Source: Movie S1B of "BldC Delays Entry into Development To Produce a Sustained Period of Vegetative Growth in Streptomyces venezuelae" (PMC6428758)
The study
The authors ask what BldC, a small DNA-binding protein, does in the life cycle of this filamentous, spore-forming bacterium. They compare the wild type, a bldC deletion mutant and the complemented mutant by electron microscopy, time-lapse imaging, ChIP-seq and RNA-seq.

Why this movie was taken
It is the wild-type reference for the time-lapse comparison. The strain has intact bldC and grows in liquid MYM medium in a microfluidic system. It carries FtsZ-YPet (yellow), a fluorescent fusion expressed from the native ftsZ promoter; FtsZ forms rings at cell division sites. Streptomyces has two kinds of division: cross-walls that compartmentalise vegetative hyphae, and sporulation septa. Single panel, YFP channel only (100 ms exposure); the matching DIC view is a separate movie. One image every 30 min, played at 5 frames per second. The clock at bottom left (hours:minutes) gives time after the first image; usable frames run from 06:30 to 22:30. No scale bar in the frames shown.

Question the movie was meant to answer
In the wild type, where and when does FtsZ signal appear in the hyphae, and how does its pattern change over time?

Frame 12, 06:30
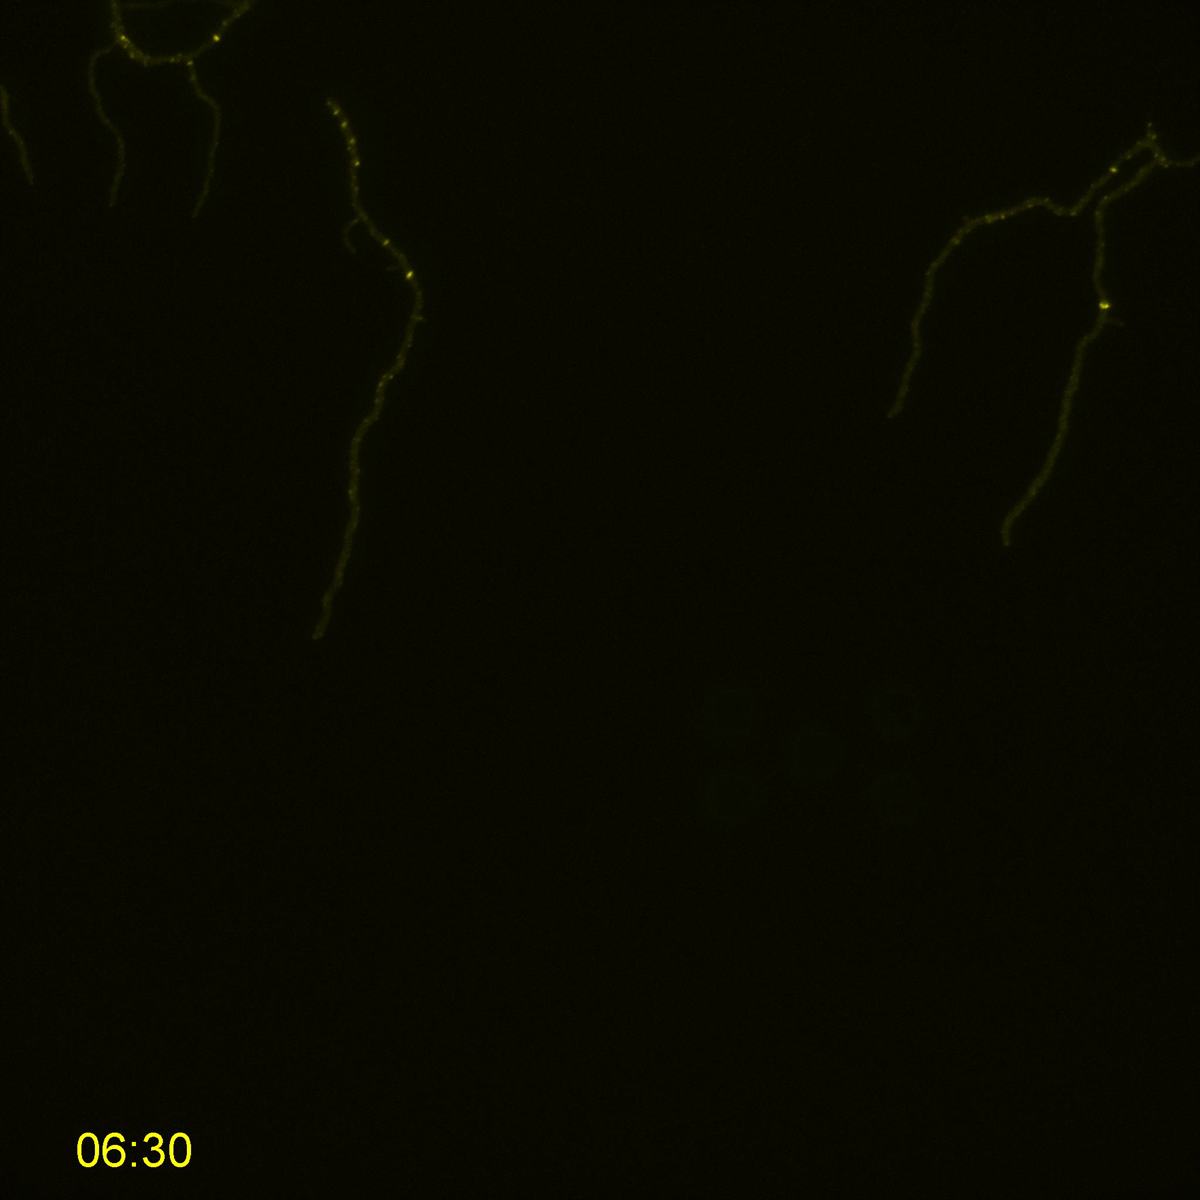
These wild-type *Streptomyces venezuelae* hyphae are growing vegetatively, with FtsZ at a low level and only occasionally gathered into likely division sites. Hyphae of this genus are long, multi-genome tubes that extend at their tips, where the polar protein DivIVA directs wall synthesis, and they branch by setting up new tips along the sides. Growth therefore doesn't need division. FtsZ, a tubulin-like GTPase, polymerises under the membrane and guides septum building in two modes: sparse cross-walls that divide a hypha into connected compartments, and later, in sporulating hyphae, ladders of closely spaced rings whose septa cut the filament into spores. BldC is a developmental regulator, and this strain shows when that switch comes if BldC is intact.

Here, FtsZ-YPet is faint and mostly spread along the filaments, with a few isolated bright spots, mainly in the older parts behind the tips and near some branch points. These are probably single rings at future or forming cross-walls, though short-lived FtsZ assemblies would look similar, and a septum can't be seen in this channel. The leading stretches hold diffuse protein with no bright rings, and short side branches are emerging behind them. No hypha shows a regular ladder, so sporulation division hasn't visibly begun.

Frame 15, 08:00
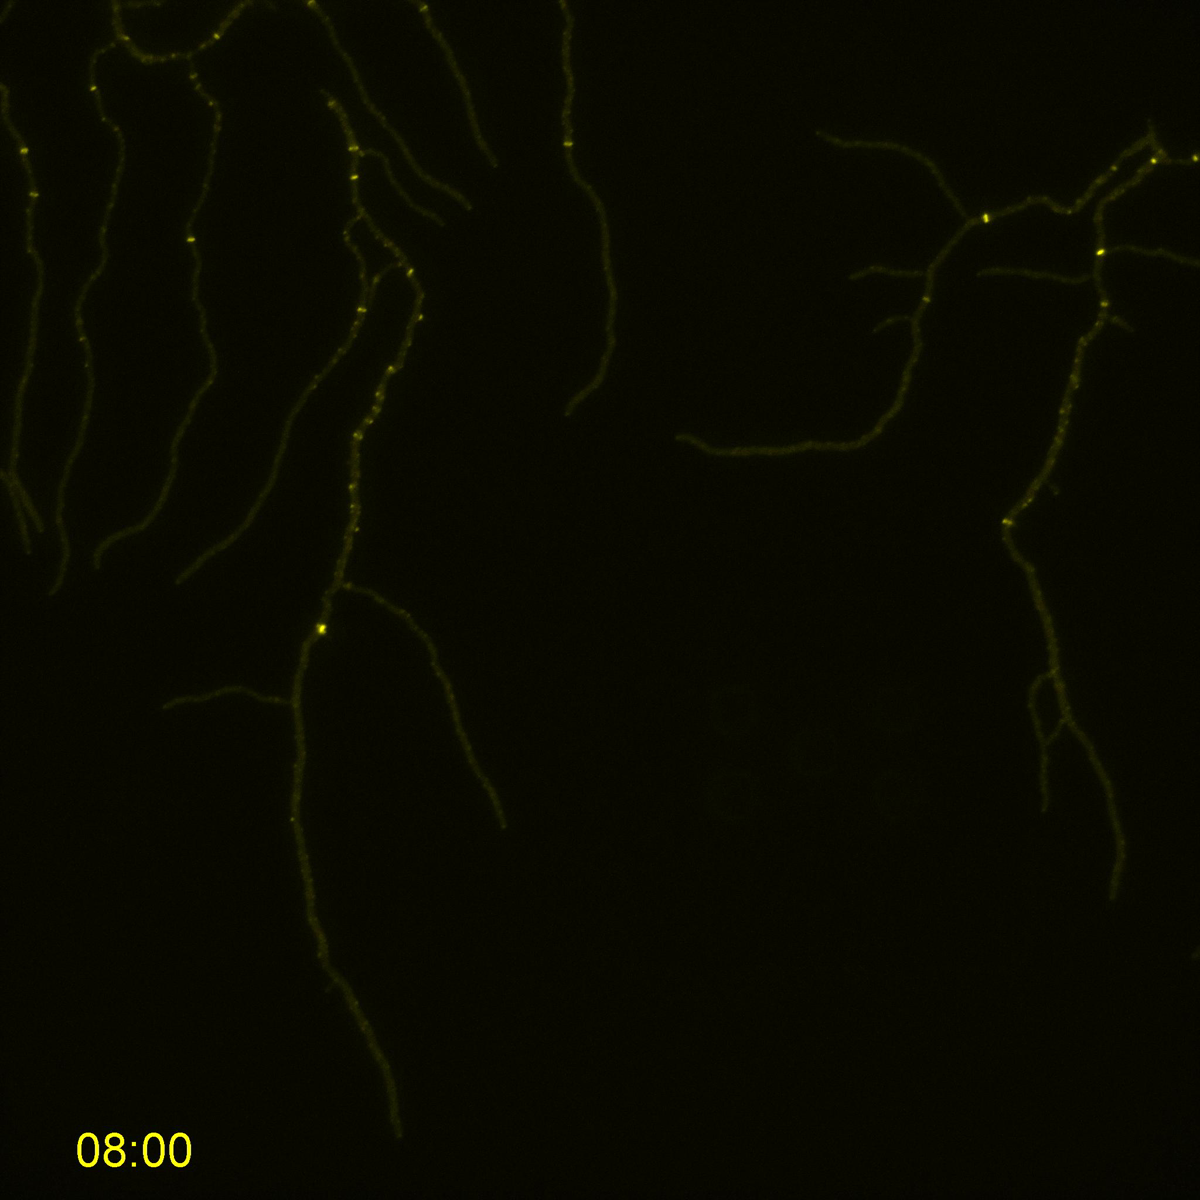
The mycelium is still in vegetative growth, adding length at its tips and new tips along its sides. The longest hypha advanced by about the same distance in each half hour, which fits steady polar wall synthesis, and branches broke out well behind its tip and then lengthened quickly. Each new tip multiplies the sites where wall can be added, so the network expands faster than any one hypha could.

FtsZ-YPet remains diffuse in the newest stretches and gathers into isolated bright foci farther back. On the two leading hyphae, strong foci now lie close to where the tips were 90 minutes ago, so FtsZ assembly follows growth at a distance, probably at future cross-walls. Another sits beside a new branch base. Some foci stayed in place while others brightened and faded within half an hour, so only some are likely to be committed rings. Spacing is irregular and no ladder has formed: this is still the sparse division mode.

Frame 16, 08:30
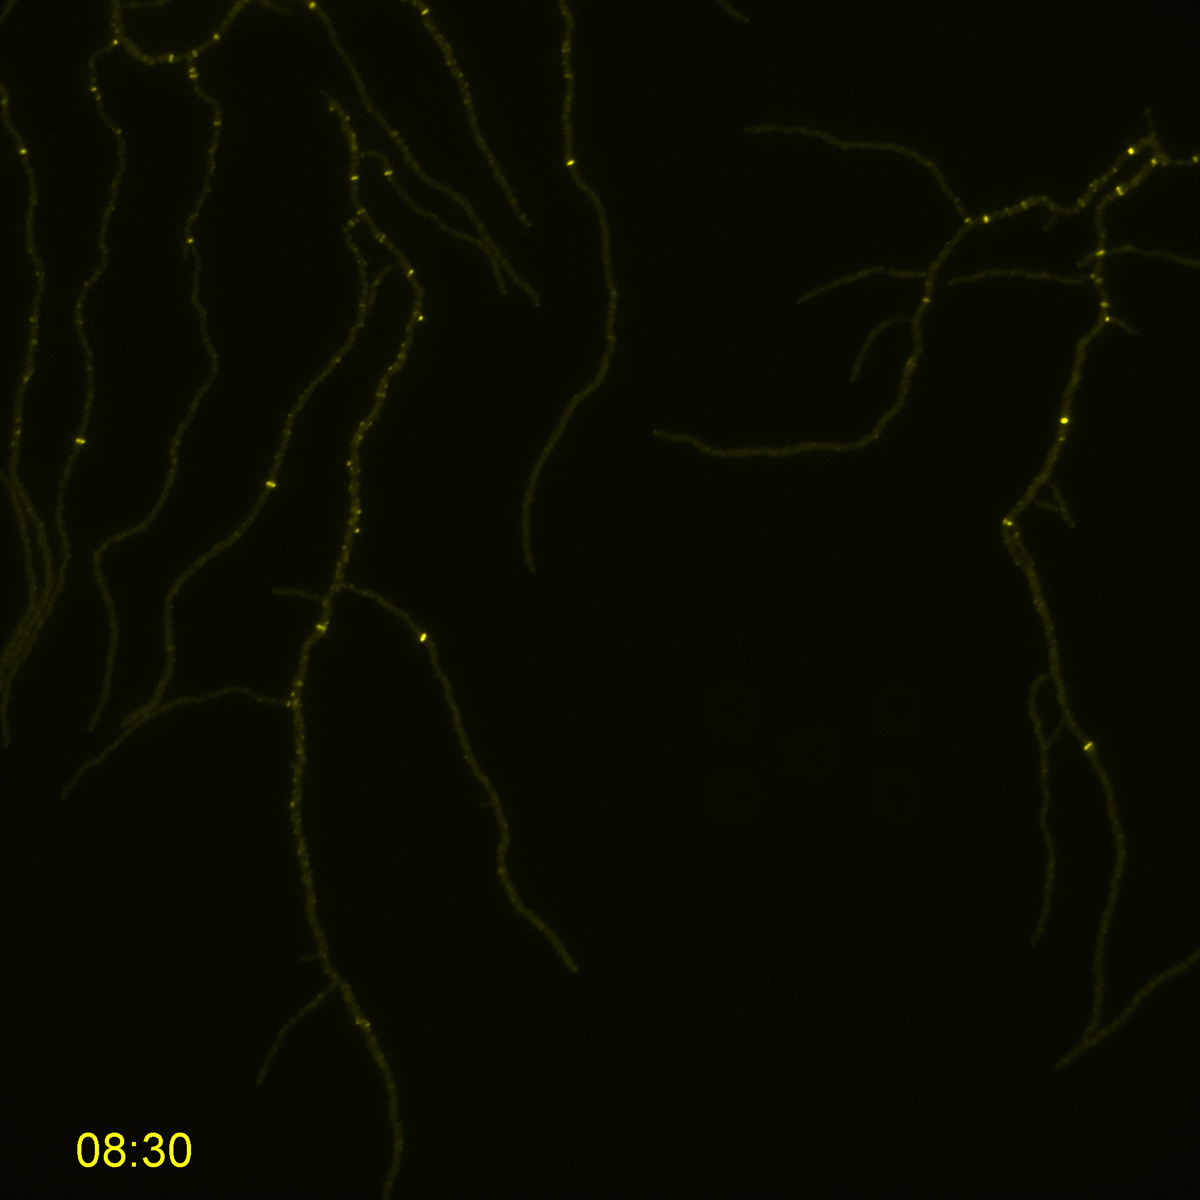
The hyphae are still vegetative, and FtsZ is now assembling in stretches that recently held only diffuse protein. Narrow FtsZ-YPet bands spanning the hypha, as a ring seen edge-on would look, have appeared well behind the tips of several hyphae. One is in a side branch that had no bright ring half an hour ago, so branches are probably setting up their own cross-walls. They remain solitary, with no ladder.

The rings also turn over. The bright focus just ahead of that branch's base is now a dimmer band at the same site. On a neighbouring hypha, an older band has faded while a stronger one formed closer to the tip. FtsZ may be leaving finished septa and being reused, but abandoned assemblies would look the same.

Meanwhile the tips kept extending. A small bud on the longest hypha has become a branch, and another has emerged opposite an older one, so growth continues during division.

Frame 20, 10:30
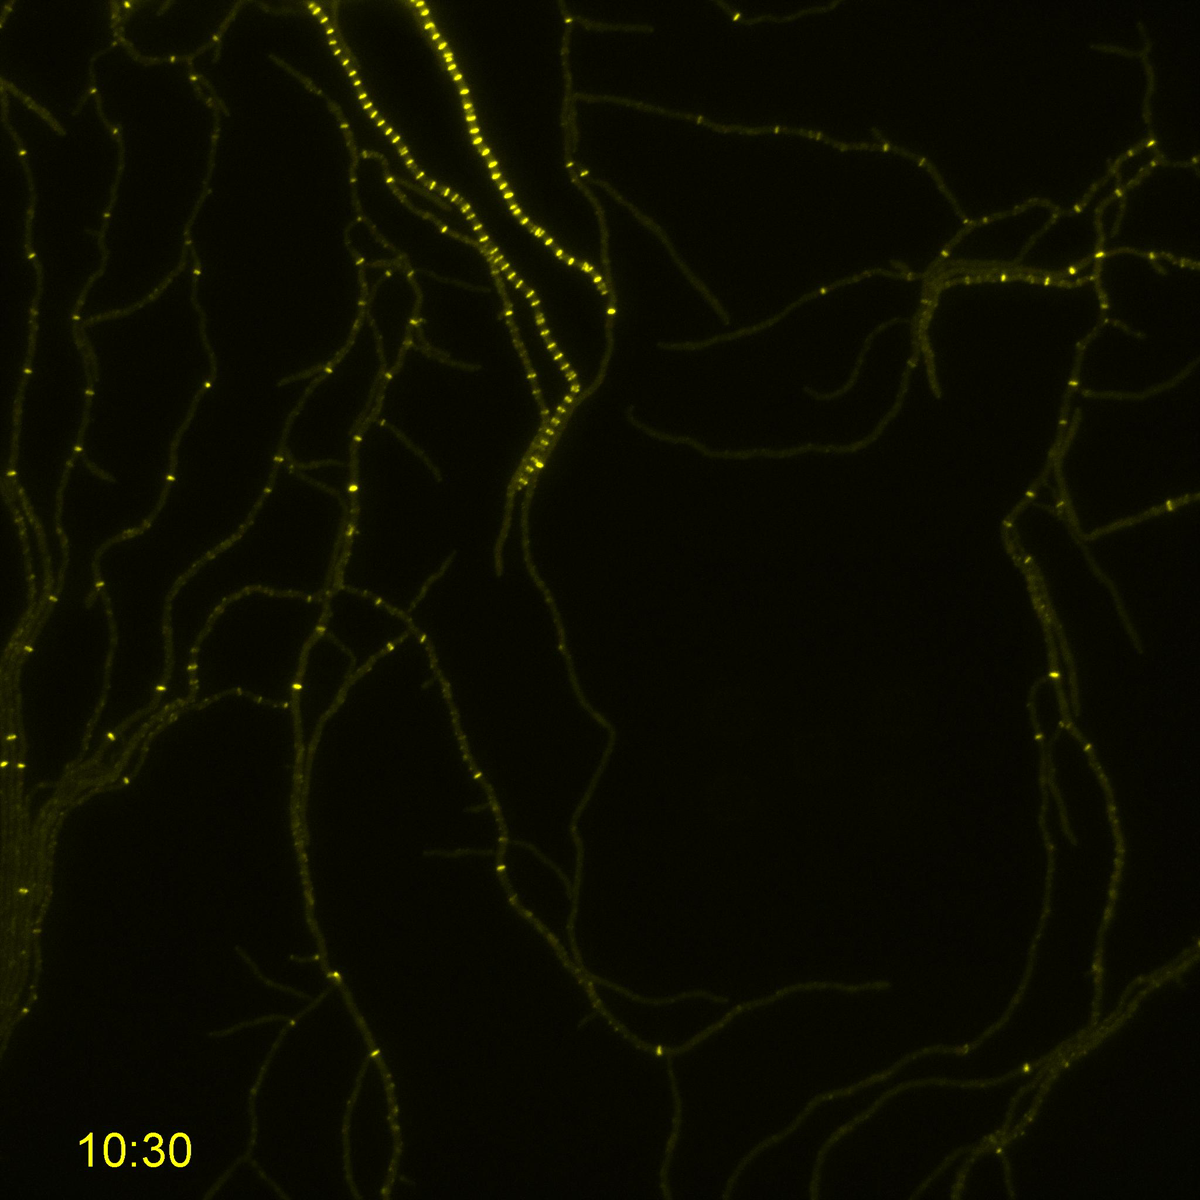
Two hyphae have switched to sporulation division, and a few others are just starting to gather bands. In the first, FtsZ-YPet foci multiplied along the filament at about 09:00, became closely spaced rings by 09:30, and then brightened into a regular ladder. The second followed roughly half an hour later. Rings appear along long stretches nearly together, so each stretch seems to commit as a unit, probably because its cytoplasm shares the developmental signal.

The whole filament brightens, so FtsZ is probably accumulating as well as reorganising. In other *Streptomyces* work, ftsZ transcription rises at sporulation [PMC3781837], and SsgB, SepF and dynamins help position, anchor and stabilise the rings [PMC8748795]. The ladder rings persist and strengthen, unlike the transient vegetative foci.

The first hypha's tip nearly stopped advancing as its ladder formed, and the second also stalled by 10:30, which suggests a shift from polar growth to division; in other *S. venezuelae* movies, too, rings become clear as tip extension ends [PMC4852455]. A thinner filament beside the second ladder, and one in the cluster across the open area, now carry several weak bands at uneven spacing while their tips still advance, so they may be next. Other hyphae still extend and branch with solitary bands, so the switch is local.

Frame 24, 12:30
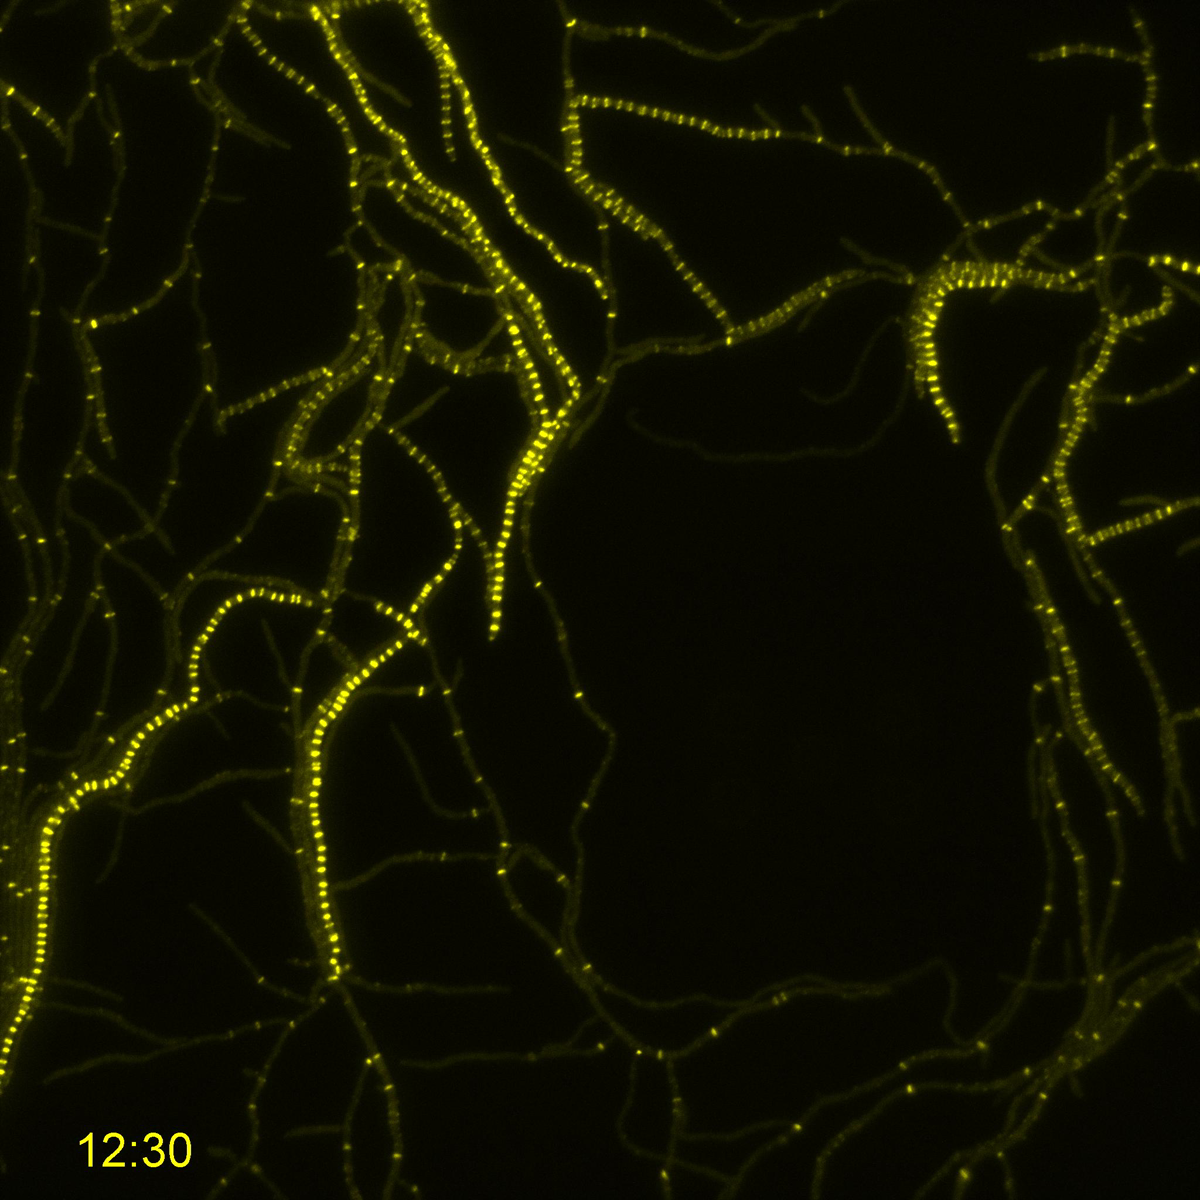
Sporulation division has spread from the first pair to many hyphae, each apparently starting on its own schedule. Two neighbouring filaments show the assembly sequence. FtsZ-YPet foci multiply by 11:00, become crowded, uneven bands by 11:30 and form a ladder by 12:00. By 12:30 the rings are bright and evenly spaced, with little signal between them. Protein in scattered, probably mobile polymers is likely being gathered into stable rings, on top of increased FtsZ supply.

Tip growth stops as ladders form. The hypha beside the second ladder advanced until about 11:00, slowed as its rings strengthened by 11:30, then halted; its ladder now reaches almost to the tip.

Vegetative hyphae lying against sporulating ones still carry solitary bands, and thin new branches keep extending, so shared medium alone doesn't set the timing. Some ladders end abruptly along a filament path, perhaps at cross-walls, so the committing unit may be a compartment rather than a whole hypha.

The very first ladder has already passed its peak. Its signal levelled off at 11:30–12:00 and has since fallen by about an eighth, and its bands have become smaller and less even, so FtsZ may be starting to leave its rings while most other ladders are still filling. No spores are distinguishable in this channel.

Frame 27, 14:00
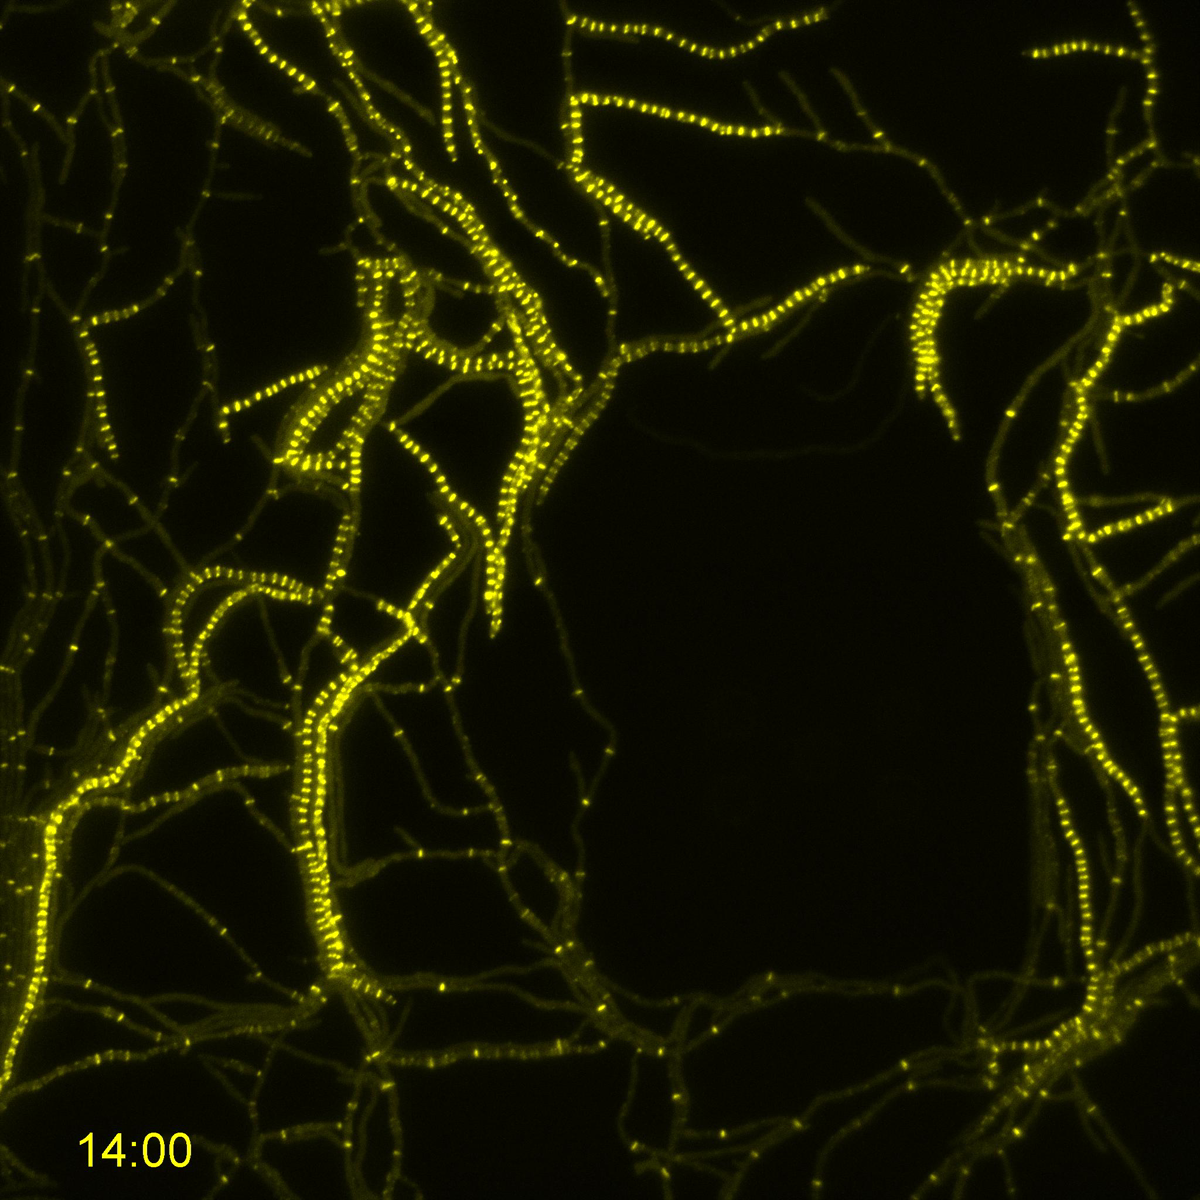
Sporulation division is now a second, broader wave, while the earliest ladders go on losing FtsZ. In the looped cluster of hyphae and several side branches, faint, crowded FtsZ-YPet bands at 12:30 sharpened into bright ladders by 13:30–14:00, so new recruits repeat the earlier sequence in about 60–90 minutes.

Meanwhile, the long filaments above them, which laddered first, dim progressively. The first has lost about a quarter of its peak signal, and its rings are weaker, patchier and fewer; the second, which peaked slightly later, has lost less. Neighbours brighten under the same exposure, so field-wide bleaching is unlikely to explain this. FtsZ is probably leaving rings as septa close, as known from other *Streptomyces* work, where wild-type rings mature, constrict and disassemble after about two hours [PMC8748795], but closure can't be seen here.

One ladder stops partway along its filament path, and beyond it small branches keep lengthening with only sparse FtsZ bands. That strengthens the case for commitment by compartment. Other hyphae remain vegetative, so the mycelium holds growing, dividing and probably late-dividing compartments together.

